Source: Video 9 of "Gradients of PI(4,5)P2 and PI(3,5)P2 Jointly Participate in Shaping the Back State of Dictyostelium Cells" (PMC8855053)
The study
The authors screen for proteins located at the trailing edge of Dictyostelium discoideum cells, and test how membrane phosphoinositide lipids, including PI(4,5)P2 and PI(3,5)P2, relate to the back of the cell.

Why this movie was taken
To lower two lipids in the same cell. The cells lack PIKfyve, the kinase that makes most PI(3,5)P2 (label "pikfyve-"). They also carry a rapamycin-inducible system: a membrane-anchored FKBP and the PI(4,5)P2-specific phosphatase Inp54 fused to mCherry-FRB. Rapamycin links FRB to FKBP and is meant to bring Inp54 to the plasma membrane, where it removes PI(4,5)P2. Left panel: mCherry-FRB-Inp54 (red, label "Inp54"); it reports where the phosphatase is, not the lipid. Right panel: the same field in transmitted light (grey). Rapamycin is added at 04:15. One frame every 15 s; the printed clock (min:s) runs from 00:00 to 23:30. Scale bar 5 µm.

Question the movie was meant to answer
After rapamycin is added, where is Inp54, and do the shape and surface behaviour of the cell change or stay the same?

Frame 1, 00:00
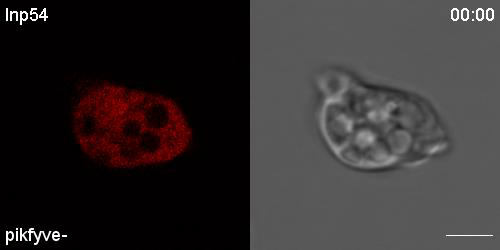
This Dictyostelium amoeba still holds its phosphatase in reserve: mCherry-FRB-Inp54 fills the cytosol with no brighter rim at the cell edge, as expected before rapamycin links FRB to the membrane-anchored FKBP. PI(4,5)P2 at the plasma membrane should therefore be largely intact, although no lipid reporter is present to show it.

In motile amoebae generally, Ras, PIP3 and branched actin drive the front, while PI(4,5)P2, myosin II and PTEN mark the back and sides; PI(4,5)P2 also helps tie the actin cortex to the membrane. PIKfyve makes PI(3,5)P2 mainly on endosomes, where it supports their maturation. With that kinase already missing, recruiting Inp54 will test whether losing both lipids alters the cell's shape and surface.

The cytosol is crowded with rounded compartments that exclude Inp54 and match vesicles in transmitted light. They are probably macropinosomes and endolysosomes, and such swelling is known in PIKfyve-deficient cells, but wild-type cells fed in liquid medium also carry large vacuoles. The cell is elongated, tapering at one end and bearing a small rounded projection at the other. That projection holds little Inp54, so it may be a macropinocytic cup, a bleb, or a part lying outside the confocal plane; one frame cannot tell front from back.

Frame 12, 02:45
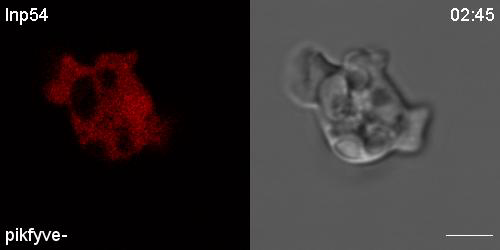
The amoeba is actively throwing out and withdrawing protrusions before any rapamycin, so missing PIKfyve alone does not stop it from remodelling its surface. At 00:30 it extended one long tapering projection from a rounded body; by 01:00 that had collapsed to a small point and a new, out-of-focus extension rose from another side. From 01:30 protrusions persisted on opposite sides, and they are now broad lobes, with a curled ruffle or cup between one of them and the rest of the cell edge. With competing lobes and little net travel, the cell has no stable front.

The lobes contain few vesicles, as expected where a dense actin network excludes organelles, so they are probably actin-driven pseudopods and ruffles, though actin is unlabelled. Inp54 enters them with the cytosol and still forms no membrane rim. A larger vacuole now lies beside one lobe; fusion, fresh macropinocytosis or a shift in focal plane could explain it. This restless surface is the baseline for judging Inp54 recruitment.

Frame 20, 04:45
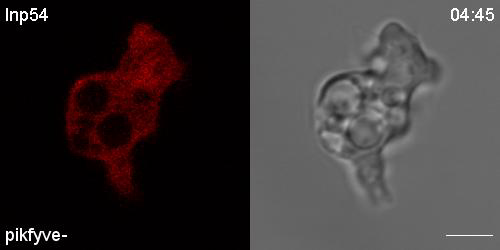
The first trace of Inp54 recruitment may be appearing, 30 s after rapamycin. A thin, slightly brighter line follows the rounded side of the cell at 04:30 and 04:45, but it is patchy. Cytosol squeezed between a large vacuole and the membrane could look similar, and most Inp54 is still cytosolic. Any PI(4,5)P2 loss is unmeasured and probably only beginning.

The amoeba kept replacing its protrusions throughout. One lobe had withdrawn by 03:30, and two others, one holding a rounded vesicle or cup, stood out at 04:00. By 04:30 a long projection and a shorter one emerged from roughly opposite sides. In the next 15 s the first broadened into a vesicle-poor lobe while the second lengthened. This turnover resembles the baseline, so it cannot yet be credited to Inp54; adding liquid might also stimulate the cell.

The large vacuole seen earlier persists, making a brief focal effect less likely. A second suddenly looks larger at 04:45, perhaps through fusion with neighbours or a focus change. Neither vacuole membrane clearly gathers Inp54.

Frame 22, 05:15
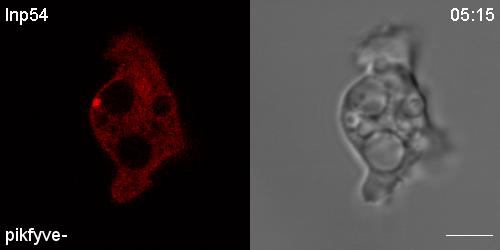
Inp54 recruitment is still weak a minute after rapamycin, but the case for it is slightly stronger. A thin line of Inp54 persists where a vacuole presses against the rounded side of the amoeba. Such a narrow strip of cytosol should look dim, so some enzyme has probably docked at the membrane there. Most remains cytosolic, and the protrusions show no clear rim.

At 05:15 a compact, bright Inp54 spot appears on that same edge. It might be phosphatase caught on a membrane fold or on a small vesicle carrying the FKBP anchor, or an aggregate drifting into the focal plane; whether it lasts will help to decide.

The surface keeps remodelling. Both opposing projections sharpened to points at 05:00, then one shortened to a blunt stub while the other became blurred, perhaps lifting as it withdrew, and a new out-of-focus extension rose from the flank. This still matches the pre-rapamycin turnover. The large vacuoles persist, supporting real compartments rather than focal effects.

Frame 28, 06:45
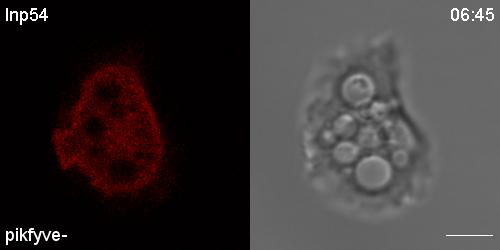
Inp54 is now docking around much of the plasma membrane. By 06:00, under two minutes after rapamycin, a thin rim follows nearly the whole cell edge, including stretches with no vacuole behind them, so squeezed cytosol no longer explains it. Much enzyme is still cytosolic, and the rim is patchier at 06:30 and 06:45. PI(4,5)P2 loss has probably begun at the surface, though no reporter shows it. The compact spot had faded by 05:30, which favours a transient fold or vesicle over a stable docking site.

The amoeba meanwhile withdrew its long projections, leaving ragged tips at 05:30 and 05:45, and then flattened. From about 06:00 a blurred, vesicle-poor skirt surrounds the body beyond the Inp54 outline, probably a thin sheet outside the confocal plane, and the Inp54 profile itself grows from about 120 to 155 µm² by 06:45, although focus drift could exaggerate both. No such skirt appeared before rapamycin, so this all-round spreading is new in the movie, unlike the small ragged lobe that emerges from one flank at 06:45. In other work, lowering PI(4,5)P2 with Inp54 makes some cells fan-shaped or oscillatory [PMC8666840]. One episode, soon after liquid was added, cannot show that cause here.

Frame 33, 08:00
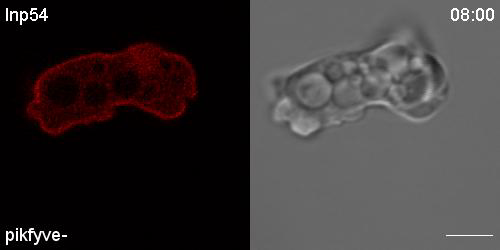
Inp54 has now moved decisively from cytosol to plasma membrane: by 07:30 a clear rim outlines most of the amoeba, and at 08:00 it is nearly continuous, with a dimmer cytosol. The rim follows convex lobes and the concave flank alike, so recruitment shows no obvious front or back preference. The large vacuoles acquire no comparable rim, as expected if the FKBP anchor sits mainly at the surface. PI(4,5)P2 is probably falling, still unmeasured.

The cell also gave up its spread shape. Its thin skirt drew in at 07:00 and 07:15, leaving fine spikes, possibly retraction fibres, and the body was compact by 07:30. A long projection with a rounded tip extended at 07:45, and by 08:00 the cell was elongated and two-lobed, with small, smooth, vesicle-free bulges at one end. These could be blebs, which weaker cortex–membrane attachment might favour, or actin-driven lobes. Protrusion clearly survives recruitment, and baseline turnover was similarly rapid, so no lasting shape change is established yet.

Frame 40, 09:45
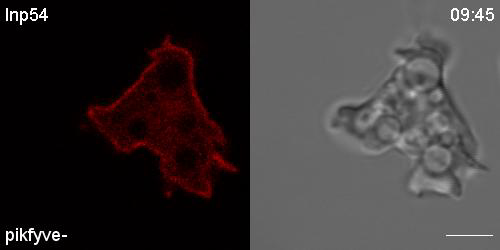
Inp54 is now stably docked at the plasma membrane: from 08:00 on, its rim follows nearly the whole amoeba through every change of outline, although some enzyme remains cytosolic. It also marks thin projections, where closely apposed membranes would concentrate signal, so their brightness need not mean preferential recruitment. The large vacuoles still lack a matching rim.

Protrusion and withdrawal continue within single 15 s intervals. The end bulges of 08:00 shrank to a small Inp54-rich knob by 08:15. At 08:30 a narrow waist separated two lobes, but it had broadened by 09:00, so this was not division; opposing lobes pulling apart or local myosin contraction could explain it. The cell then spread into three corners with straight or concave edges, suggesting tension between adhesion sites. Fine spikes at its corners may be retraction fibres or filopodia. The vesicle-free lobe at 09:45 is angular, which favours an actin-supported ruffle over a rounded bleb. Whatever PI(4,5)P2 remains, the cell still remodels vigorously, with perhaps a more angular, spiky outline, but no lasting change is established.

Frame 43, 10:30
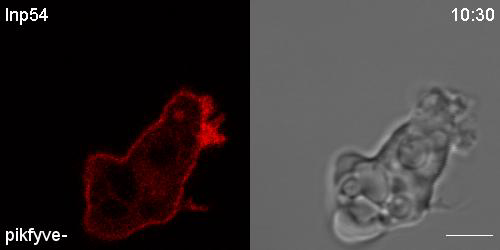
Inp54 stays docked around the whole plasma membrane, and the amoeba now makes rounded, bleb-like bulges as well as angular protrusions. It had become oval by 10:00 and bore a smooth, organelle-poor knob, rounder than the pointed or ruffled projections made before rapamycin. A continuous Inp54 rim separates knob from body, so the two probably join outside the focal plane. By 10:15 the knob was gone and the cell was concave-sided, pulled out at corners, with a tapering tether.

At 10:30 its two ends differ sharply. One flank carries a crumpled, finger-like tuft with intense Inp54, while the opposite end bears smooth, vesicle-free bulges whose rounded outline favours blebs over ruffles, though actin is unlabelled. The tuft is probably folded membrane left by retraction, as in the wrinkled rear of many amoebae; stacked folds alone could explain its brightness, so it need not mean selective recruitment. A nearby internal Inp54 spot may be an infold or vesicle.

The cell partly left and re-entered the field too quickly for ordinary crawling, so weak adhesion or stage repositioning may contribute; direction cannot be judged.

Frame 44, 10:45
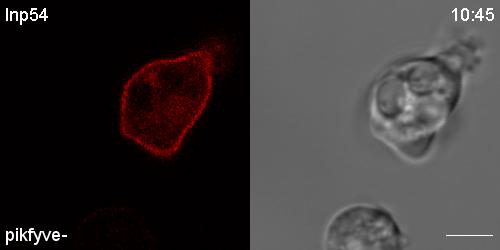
The amoeba has pulled its elongated body into a compact pear shape within 15 s, probably by cortical contraction and withdrawal of its lobes, though rounding up out of the focal plane could exaggerate the shortening. Inp54 stays docked in a nearly even rim through this change, so the membrane anchor holds as the surface is reshaped.

The crumpled tuft persists at one end, while a smooth, vesicle-free lobe protrudes opposite it. This is compatible with a wrinkled rear and an active front, but two frames do not establish polarity. Inp54 in the tuft now looks faint and blurred, probably because the tuft has left the confocal plane; this gives no support to selective enrichment there. Large vacuoles still exclude Inp54, and the internal patch beside one may be trapped cytosol or a vesicle.

A second, rounder cell appears at the field edge with barely detectable Inp54, probably reflecting low expression or focus. Its arrival fits stage repositioning, so displacement remains unreliable.

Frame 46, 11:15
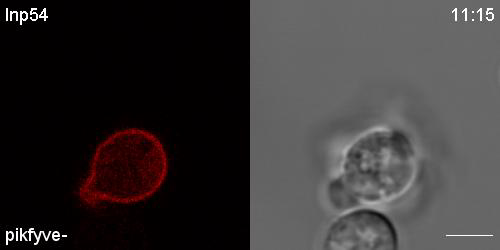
The amoeba now shows real front–back behaviour: by 11:00 its smooth, vesicle-free lobe had swollen into two rounded bulges and the body stretched behind it, with the crumpled tuft still trailing. By 11:15 the body had followed and rounded up beside its neighbour. Its centre moved about 9 µm in 30 s while the neighbour shifted only about 0.5 µm, so this is not stage repositioning, and it strengthens the reading of the tuft as a rear. The bulges' balloon-like outline suggests pressure-driven blebs pushed out ahead of rear contraction, though actin-driven extension could contribute. So large a step also suggests weak adhesion; drift of a loosely attached body may have added to it.

Inp54 lines the advancing bulges, sides and rear almost evenly, so the phosphatase at the membrane has prevented neither protrusion nor brief polarised movement; remaining PI(4,5)P2 is unknown.

At 11:15 the tuft is no longer distinct and the vacuoles are poorly resolved, with blurred material around the cell. The cell has probably shifted in height, so neither retraction of the tuft nor vacuole loss can be concluded. A small lobe persists beside the neighbour, with Inp54 brightest where its base narrows, probably from closely apposed membranes.

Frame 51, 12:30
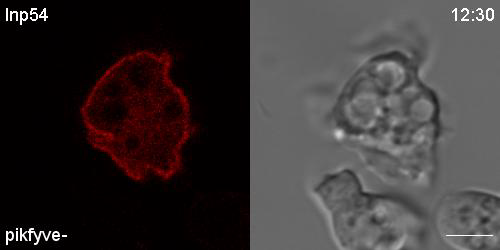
The front–back polarity seen at 11:00 has not lasted: the amoeba returned to ruffling on several sides at once. At 11:30 it carried a narrow knob, a stubby projection opposite and a vesicle-free skirt, and its large vacuoles are visible again, so their blurring at 11:15 came from focus. That also means its apparent enlargement may be partly a lower confocal section.

At 11:45 two curved horns flanked a concavity, probably a macropinocytic cup or ruffle. The horns were gone by 12:00, with no Inp54-lined vesicle evident beneath, so uptake is unproven. Inp54 spots beside the cell then probably mark ruffles or filopodia joined out of plane.

By 12:15 protrusion was concentrating in one broad, folded, vesicle-poor sheet, with the large vacuoles held behind it; at 12:30 its edge is notched. Such thin folds suggest actin-driven extension more than blebbing. Inp54 still lines sheet and body, and its doubled line on one flank fits folded membrane. A neighbour with barely detectable Inp54 also extends a blunt lobe.

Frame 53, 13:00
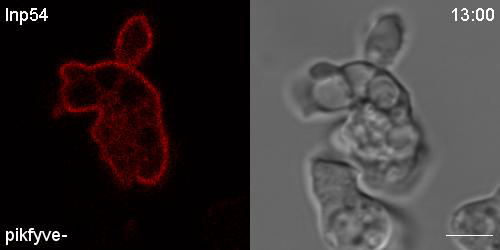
The amoeba switched its protrusive activity to the opposite end within 30 s. At 12:45 the broad sheet narrowed and its edge crumpled into convoluted, Inp54-bright folds, while a thin ruffle rose partly out of plane on the far side. By 13:00 the folds had given way to a blunter, smoother end, and a vesicle-free, balloon-like lobe stood where the ruffle had been. The sheet was therefore another short-lived protrusion, not a lasting front.

The lobe's smooth outline and narrow neck suggest a bleb, but its origin at a ruffle fits an actin-driven extension too. The Inp54 line crossing its base probably means that the two parts join partly above or below the confocal plane.

A separate side lobe is nearly filled by one large vacuole, so the cell body, not just its vesicle-poor periphery, is being deformed, perhaps by contraction at the notch behind it. Inp54 lines all these surfaces almost evenly, and the vacuoles still show no comparable rim.

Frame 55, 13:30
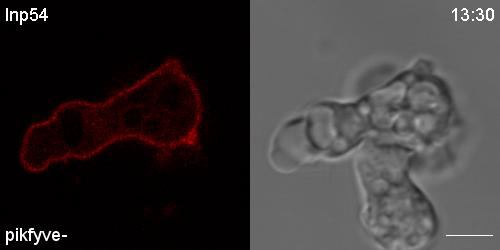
The amoeba dropped two of its protrusions and stretched along a new one. By 13:15 the balloon-like lobe had collapsed to small, Inp54-lined wrinkles, the vacuole-filled side lobe had shrunk to a crumpled knob, and a smooth, vesicle-free lobe had opened below it. By 13:30 the cell had elongated along that lobe: its tip advanced about 5 µm relative to the neighbour, while the far end drew in by about 2 µm. The shared displacement of both cells is probably stage movement.

A large vacuole now sits well inside the extension, behind a clear cap, so the cell body is following its leading edge. Contraction farther back probably squeezes cytoplasm forward, with the smooth, rounded tip growing as a bleb or by actin extension. Inp54 shows no membrane line between cap and vacuole, so the cytoplasm appears continuous.

Inp54 still rims tip, sides and rear, brightest at one rear corner where membrane is probably folded. The whole cell dims by about a quarter within this one interval, cytosol more than rim. Release would brighten the cytosol, and steady bleaching would not act in a single step, so a focus or imaging change is more likely.

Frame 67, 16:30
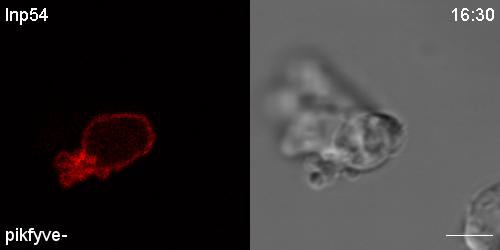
The amoeba spread, rounded up, began bulging on several sides and then probably lost much of its hold on the substrate. At 13:45 the clear cap of its long extension was a rounded bulb outside the focal plane. From 14:00 to 14:45 the cell lay flattened, with a ragged, spiky edge, and by 15:00 it had rounded up with blurred lobes beside it. By 15:15 two smooth, rounded, Inp54-lined lobes stood out, one on a narrow neck toward the neighbour, from which the cell soon parted; another smooth bulge followed at 15:30 and a smaller one at 16:15. Such rounded, organelle-poor bulges, coming and going within 15–30 s, suggest blebs driven by cortical contraction, though actin and myosin are unlabelled. By 16:30 only a small oval is in the confocal plane beside a large blurred mass. Most of the body has probably lifted, so the small outline need not mean lost volume.

Surplus membrane is meanwhile gathering into a tuft, a small stalk at 15:30, a beaded cluster with a long tether at 15:45, and ring-like profiles at 16:00 and 16:30. These may be small blebs or folds left as the surface contracts.

Inp54 stays on the entire visible rim and is brightest in the tuft, where packed membrane could suffice. The rim has recovered its clarity since 14:00 while the cytosol stays dimmer than before 13:30, which argues against release.

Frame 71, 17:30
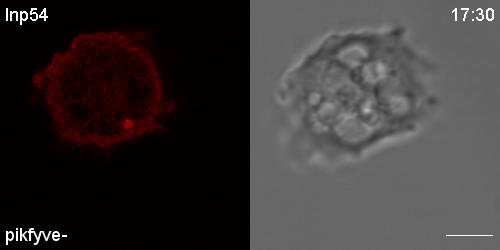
The amoeba was only briefly lifted: it came back into the focal plane, stretched out, and then appears to have spread again. At 16:45 nearly its whole body, about 20 µm long, lies in focus, so the blurred mass at 16:30 was probably this cell rather than an unlabelled one above it. A smooth cap opposite a crumpled, Inp54-rich tuft briefly restores the front–rear arrangement of 11:00.

By 17:00 the cell was shortening, with its tuft end out of focus, and by 17:15 it was round, surrounded by a blurred skirt, probably a thin sheet spreading in another plane. By 17:30 its outline was angular and spiky, as if held at several adhesion sites, and no end dominated.

Inp54 still follows the surface, though its rim is dimmer and wider, as a sloping membrane would appear; release is not needed to explain it. Inp54 streaks and spots inside may be infoldings or vesicles carrying the anchor, but they cannot be traced between frames. The large vacuoles remain unrimmed.

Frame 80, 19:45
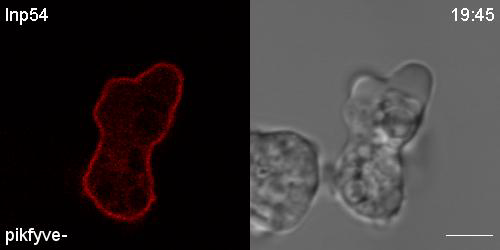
The amoeba gave up its spread, spiky shape and elongated again, so shape-changing remains fully active more than 15 minutes after rapamycin. Its anchored corners smoothed away by 18:30, and at 19:00 the more compact body trailed a fine thread with an Inp54-bearing segment, probably a retraction fibre pulled from a releasing adhesion. At 19:00 and 19:15 a large part of the cell also hung out of focus on one side, probably a lobe lifted from the substrate. By 19:30 the cell had stretched to nearly 20 µm with a narrow waist, probably from lobes pulling apart or local cortical contraction.

By 19:45 the waist had widened from about 4 to 6 µm, arguing against division so far, and two smooth, vesicle-free lobes projected from one end. No Inp54 line crosses their bases, so they share cytoplasm with the body; their rounded, balloon-like outline favours blebs, though pseudopods remain possible.

Inp54 coats both lobes, waist and opposite end almost evenly. Its rim sharpened again from 18:30, supporting a sloping membrane, not release, at 17:30. A rounder cell without detectable Inp54 is now alongside, but one such cell is not a control for shape.

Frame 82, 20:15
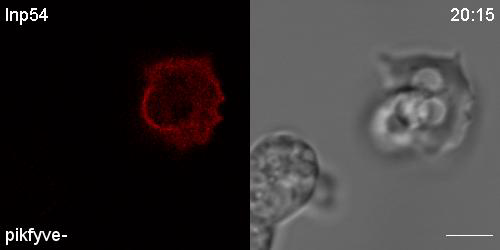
The amoeba drew in the end beside its neighbour, moved away, and spread again in its new position. At 20:00 its leading end was smooth and well focused, with Inp54 sharply around it, while the other lobe was blurred and almost without signal. That lobe had probably released from the substrate and lifted, so the weak signal need not mean Inp54 was lost there. By 20:15 the body was compact, and the far edge had advanced about 4 µm relative to the neighbour's near edge. This fits front adhesion followed by rear contraction, although the neighbour is itself changing shape.

A thin, vesicle-poor skirt with spiky corners now surrounds a thicker body containing large vacuoles. Actin-driven spreading between adhesion sites probably made it. Inp54 appears diffuse over this skirt, as expected where sloping or flat membrane fills the optical section; the arc still sharp on one side argues against general release. The return to one compact body further weakens division. The neighbour without detectable Inp54 narrows to a stalk, so such deformation is not unique to the recruited cell.

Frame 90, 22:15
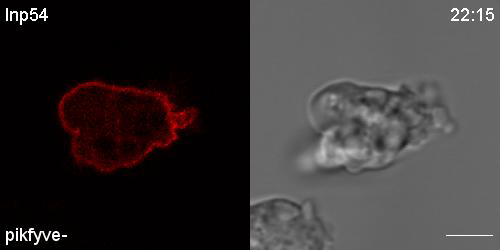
The amoeba turned a multi-lobed outline into a front–rear arrangement, pulling two large lobes back into what is now a crumpled rear. Its skirt had drawn in by 20:30, and thin ruffles flanked the body at 21:00. Clefts then deepened around two broad lobes until, at 22:00, they appeared as separate Inp54-bearing profiles beside the body. Both were gone by 22:15, replaced by a folded, Inp54-rich tuft, so they had probably stayed joined out of plane rather than pinched off as fragments. This strengthens the idea that tufts are surplus membrane left by contracting lobes.

Meanwhile a smooth, vesicle-free lobe, a bleb or pseudopod, advanced at the opposite end. Between 22:00 and 22:15 the front gained about 2 µm while the rear drew in, with the neighbour nearly stationary.

Inp54 lines front and rear alike, and the rim sharpened once the skirt withdrew. In other work, recruiting Inp54 turned a sizable fraction of Dictyostelium cells fan-shaped or oscillatory [PMC8666840]. The repeated spreading and contraction here could be related, since this cell made no such skirts before rapamycin, but its baseline lasted only four minutes.

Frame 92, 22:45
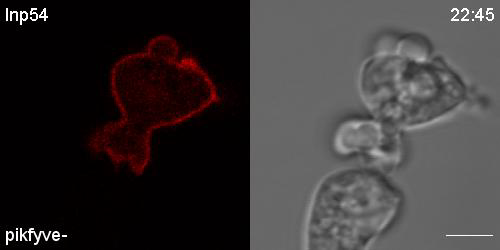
The amoeba pushed out several smooth, balloon-like bulges at once, the fullest burst of blebbing so far. By 22:30 two organelle-free spheres about 3 µm across stood on one flank and on the crumpled rear, while larger rounded lobes projected at the opposite end. Such shapes, arising within 15 s, suggest cortical contraction driving cytoplasm outward where membrane has detached, although actin is unlabelled. The rear tuft may have supplied unfolded membrane, so it is not simply an inert tail.

By 22:45 the rear sphere had collapsed to a pointed end with small beads, and the body had shortened from about 20 µm. Rounded bulges remained on the flank beside bright, folded Inp54, while the lobe nearest the neighbour was crumpled and joined to the body by a neck. The neck still contains continuous cytoplasm, so this is not separation.

Inp54 lines bulges and body alike. Blebs begin where membrane-to-cortex linkers let go [PMC12699424], so reduced PI(4,5)P2 could favour them. Rounded bulges of this kind have recurred since 10:00, whereas none was clear before rapamycin, which fits that idea, but one cell with unmeasured lipid cannot establish it. Because the neighbour was displaced too, net movement is unreliable.

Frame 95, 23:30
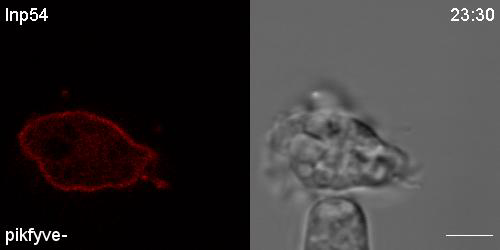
The amoeba moved its body into the lobe beside its neighbour. By 23:00 the lobe had filled out and its neck widened; large vacuoles now lay inside, with a smooth cap at one side. By 23:15 the opposite lobe had drawn in by several micrometres, far more than the neighbour shifted, leaving a blurred, out-of-focus remnant. Rear contraction probably drove cytoplasm through the neck into the anchored lobe. At 23:30 the body is an oval tapering to a beaded, Inp54-bearing thread, probably a retraction fibre, with blurred ruffles around it.

Inp54 still rims the whole surface at about twice the cytosolic level, while vacuoles remain unrimmed and some enzyme stays cytosolic. Nineteen minutes after rapamycin, protrusion, contraction and brief polarity all persist, so recruitment has not paralysed the cell. The kind of protrusion has changed, however: smooth, rounded, bleb-like bulges have come and gone in about a third of the frames since 10:00, but none was clear in the four minutes before rapamycin, when protrusions were mostly pointed or ruffled. This fits weaker cortex–membrane attachment, yet without a PI(4,5)P2 reporter or matched controls this cell cannot tie the change to loss of both lipids.

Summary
Rapamycin links FRB to a membrane-anchored FKBP, bringing Inp54 to the plasma membrane to remove PI(4,5)P2, a lipid that helps tie cortex to membrane. Before 04:15 Inp54 was cytosolic, excluded from large vacuoles, while this PIKfyve-lacking amoeba already made and withdrew pointed or ruffled lobes with no stable front. After rapamycin, a faint, patchy rim may have begun by 04:45, surrounded most of the cell by 06:00 and was nearly continuous by 08:00. By then the rim was about 1.7 times the cytosol, and cytosolic signal had fallen by about 40%. The rim lasted to 23:30, with some enzyme still cytosolic.

The amoeba kept remodelling throughout, in a changed style. It repeatedly flattened into a thin, often spiky sheet (around 06:45, 14:15, 17:30, 20:15), then compacted or elongated and pushed out smooth, rounded, organelle-poor bulges (10:00–11:15, 13:00–13:45, 15:15–16:45, 19:45, 22:00–23:00). These are probably blebs. Brief front–rear arrangements, a smooth lobe opposite a crumpled, Inp54-rich tuft, appeared around 11:00, 16:45 and 22:15. Cortical contraction, actin-driven extension and adhesion probably powered these changes, though none was labelled.

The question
The movie answers where Inp54 is clearly. It is cytosolic at 00:00 and lines the surface at 08:00, 12:30 and 23:30, around protrusions, flanks and rear alike. Its wider, dimmer rim at 17:30 fits sloping membrane better than release.

Surface behaviour changes, although movement does not stop. Clear rounded bulges appear in none of the 17 frames before rapamycin and in 18 of the 55 frames from 10:00 on; two early frames are ambiguous. Thin skirts and crumpled tufts are also new. The movie therefore supports increased blebbing after recruitment, with protrusion, contraction and brief polarity preserved. The visible parts of neighbours with little or no detectable Inp54 made blunt lobes and spikes but no comparable balloons. The cause is less certain: there is one principal cell, a four-minute baseline, no PI(4,5)P2 reporter, and no matched wild-type or phosphatase-dead control to show whether both lipids matter.

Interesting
The tufts may be membrane reservoirs. At 22:15 a tuft replaced two withdrawn lobes, and by 22:30 a smooth sphere stood on it. I am moderately confident that tufts are folded surplus membrane, less so that they feed blebs. A general membrane dye with an actin reporter, imaged in fast 3D, would test both.

Large vacuoles never gained a clear Inp54 rim, although the cell ruffled repeatedly: the signal around them rises smoothly to the cytosolic level, as it did before rapamycin. Perhaps they predate recruitment, or the FKBP anchor is retrieved after uptake. The missing rim is fairly certain, its cause unknown. Labelled dextran and a tagged anchor would show when the vacuoles formed and whether they carry it.

Spreading and compaction alternated roughly every three minutes. Lowering PI(4,5)P2 with Inp54 is known to make some Dictyostelium cells oscillate [PMC8666840], so oscillating cortical signalling is possible, but the rhythm is only suggestive in one cell and focus shifts blur the outlines. Measuring adhesion area and bleb frequency in many cells with Ras, PIP3 or actin reporters, comparing active with phosphatase-dead Inp54 in wild-type and PIKfyve-lacking cells, would test it.

